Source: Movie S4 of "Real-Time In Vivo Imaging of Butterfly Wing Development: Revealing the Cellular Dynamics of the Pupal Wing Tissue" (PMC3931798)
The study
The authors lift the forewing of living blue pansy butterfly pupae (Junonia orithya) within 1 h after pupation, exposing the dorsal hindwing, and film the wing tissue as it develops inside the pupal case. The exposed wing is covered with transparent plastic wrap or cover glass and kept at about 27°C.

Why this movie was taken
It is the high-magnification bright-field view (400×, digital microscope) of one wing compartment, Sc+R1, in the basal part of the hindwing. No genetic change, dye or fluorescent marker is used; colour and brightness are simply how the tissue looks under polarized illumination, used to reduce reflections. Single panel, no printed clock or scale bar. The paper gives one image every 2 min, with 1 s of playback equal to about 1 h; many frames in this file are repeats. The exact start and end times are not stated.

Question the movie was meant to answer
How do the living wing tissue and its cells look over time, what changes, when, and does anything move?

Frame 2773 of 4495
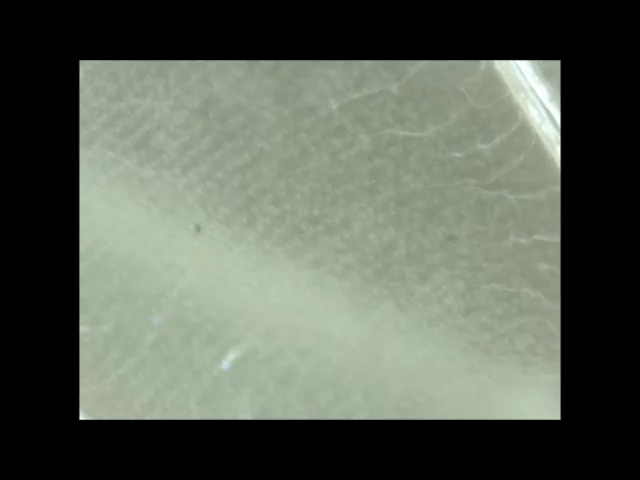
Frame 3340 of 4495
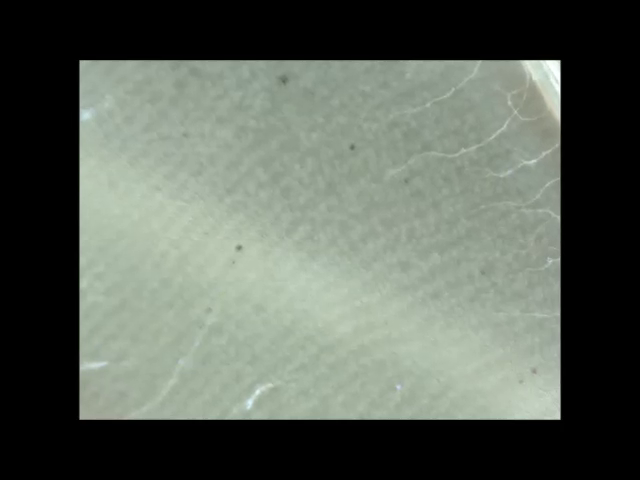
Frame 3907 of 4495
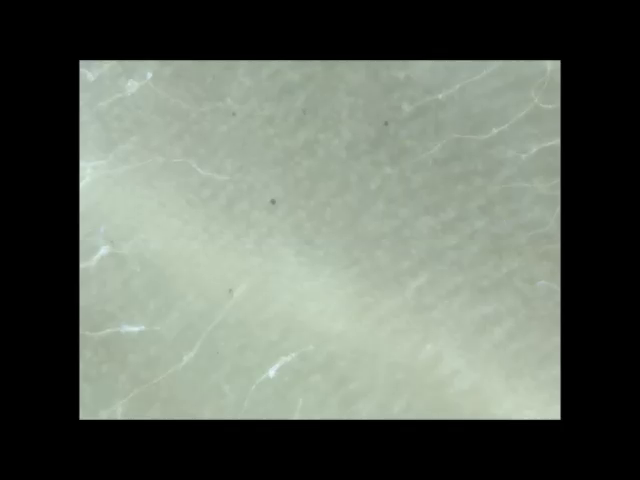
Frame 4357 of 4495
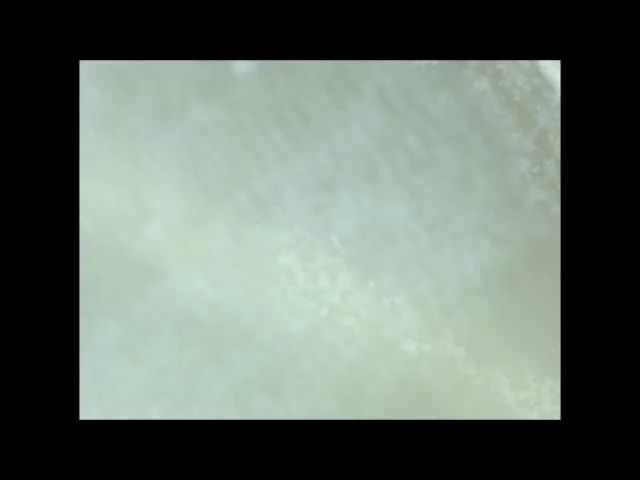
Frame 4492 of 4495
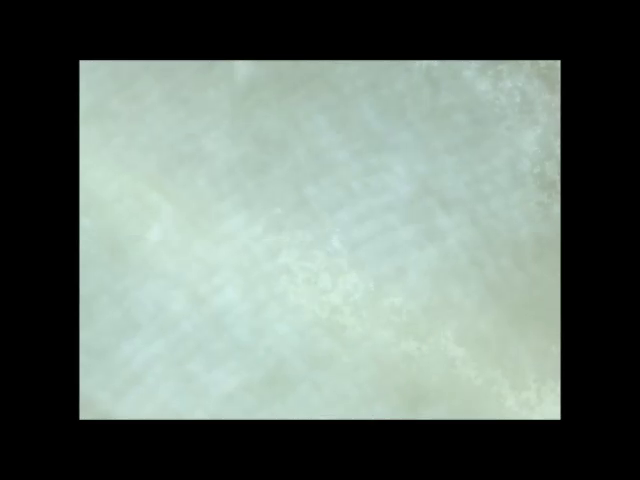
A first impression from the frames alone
One dark spot moves by itself while the other landmarks keep together. Frames: from 3722 to 3907 the slope spot shifts along the tracheal direction by about 1.5 to 2 times as much as two spots in the compartment, a spot on the lit side and the tuft. From 3978 to 4107 it shifts about twice as far as the tuft and two other spots, which agree closely with one another. The same spot is therefore the outlier twice, and each comparison is made within single frames, so drift and pulse phase cannot explain it alone. This goes beyond the notes, which compared only one or two landmarks. Inference: it may be a slowly migrating dark cell (haemocyte or macrophage-like) or a particle in a separate sliding layer. A fixed melanised injury in the same sheet is less likely. A small companion spot just beside it in 3722 and 3850 could be debris, a fragment or a second cell.

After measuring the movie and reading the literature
Dark speck slips in steps along pupal wing
In one butterfly pupa, one nearly black, cell-sized speck out of three that could be followed rode with the wing for at least six hours and then slipped about 60 and 40 micrometres past the surrounding tissue, in two of about seven contraction pulses, so it is not fixed in the wing sheet; what it is and what moved it are untested.

What is not known comes first: the depth, the identity and the cause of motion of this speck are untested, and it is one speck in one animal.

The observation itself holds. In Movie S4 a nearly black speck about 7-10 um wide sits on the lit slope. I compared it with the ring of tissue around it and ran the same test on spots A and B. Over 11 rest pairs from 3209 to 3777, about six hours, it stayed within about 4 px of its ring. Before that the record is less clean, with one step of (-10,+12) px and a gap while out of focus.

It then left its place in 2 of 11 rest-to-rest steps: 36 px, about 60 um, between 4001 and 4033, and 24 px, about 40 um, between 4081 and 4121. A and B stayed within 3 px of their rings in both. It also changes place against a tracheole tip. So 1 of 3 usable spots slips. The reader's earlier shift, 3722 to 3905, shrinks to about 8 px against local tissue, not far above the 5 px seen in a control, and cannot carry the claim.

The interpretation is partly supported. That the speck is not fixed in the sheet is well supported for the later window. 'Slowly migrating' fits poorly with abrupt steps, the first within about five minutes. Both slips span a contraction pulse, but about five of seven pulses in that period carry none, and two coincidences could be chance. A drift of up to 10 px the opposite way between slips is also left unexplained. I put passive displacement at about 60%, active movement at 20%. A dark haemocyte and surface debris remain about equally likely: size fits a cell, but I could not make out dark haemocytes in Fig 4d, and focus does not settle the layer. Spot E may also slip, with unsafe identity. In Movie S2, 188 of 205 spot steps stay with the tissue and 17 exceed 5 px, not followed up; Movie S6 could not test it.

The source shows the spots unlabelled in Fig 3e and, in the passages read, reports haemocytes and pulses without tracking this speck. The nearest paper opened reports a moving 'large black hemocyte' in the pale grass blue. What is left as new is the tissue-relative track: a hold of hours, then two steps. A focal stack and a haemocyte marker would decide what it is.

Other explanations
1. Active movement of a haemocyte. For: drift of 7-12 px over 4025-4089, and the direction reversal of that drift, which need not be passive; only 2 of 7 pulses coincide. Against: abrupt steps at high speed. About 20%.
2. Debris on the outer face, between epithelium and cuticle or covering, freed by apolysis or scale growth. For: neutral black; S stays sharp while texture around it falls (1.4 to 0.9-1.2); S sharpness follows row texture (rho 0.49) more than tracheoles (0.16) at 3209-3780. Against: this does not hold later (0.37 and 0.50 at 3785-4000; 0.17 and 0.33 after). About 35%; overlaps the passive reading.
3. Fixed melanised lesion in the sheet. Against: the ring does not share the slip. About 3%.
4. Tissue distortion, fold or parallax of the slope. For: weak texture, ring NCC only about 0.5. Against for the large steps: S changes place against a nearby tracheole tip, (47,29) at 4001 to (11,23) at 4033, though that tip may lie at another depth. About 10% for the large steps, about 50% for the early shift.
5. Identity swap. Against: one dominant spot in nearly every sampled frame; but frames were sampled 8 apart. About 3%.
6. Dirt fixed to cover or lens. Against: S follows tissue and pulses for hours. Under 2%.

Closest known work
NEAREST: PMC8320941 (opened by keyword; Zizeeria maha): 'Movement of a large black hemocyte, probably a melanocyte, was also recorded clearly'. Same: one moving black body in a forewing-lift pupal wing. Left as new here: other species, motion measured against local tissue, hold followed by two steps. Its video was not seen, so it may show the same steps.
PMC3931798 (source): free-moving haemocytes and contraction pulses, not linked in the passages read.
PMC11856899 (opened by keyword; J. orithya wounds): haemocyte migration; fast movement along veins called likely passive. Differs: wounded, labelled.
PMC6122984 (opened by keyword; Drosophila): wing hearts drive pulsed flow, beads up to 25 um/min; haemocytes sometimes tethered, sometimes migrating against flow, so it supports both passive and active readings.
PMC6237780 (opened by keyword): slow contractions in 12 butterflies; haemocytes mentioned only as earlier work.

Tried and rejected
Automatic linking of weak dark spots: 75th percentile excess 4.5 px, 90th 14.7 px over 286 steps; the large values looked like mismatches but were not checked one by one, so other slipping spots are not excluded. Companion seed snapped to S, ignored. Spot E seems to jump (-10,+10) px at the pulse near 3921, which would speak against S being unique; a second spot by 3993 and a later (+15,-7) jump make its identity unsafe. Focus correlation for depth: inconclusive. S2: 17 of 205 steps above 5 px, not followed up. A rate of slip timing against pulses was not formally tested; 2 events are too few.

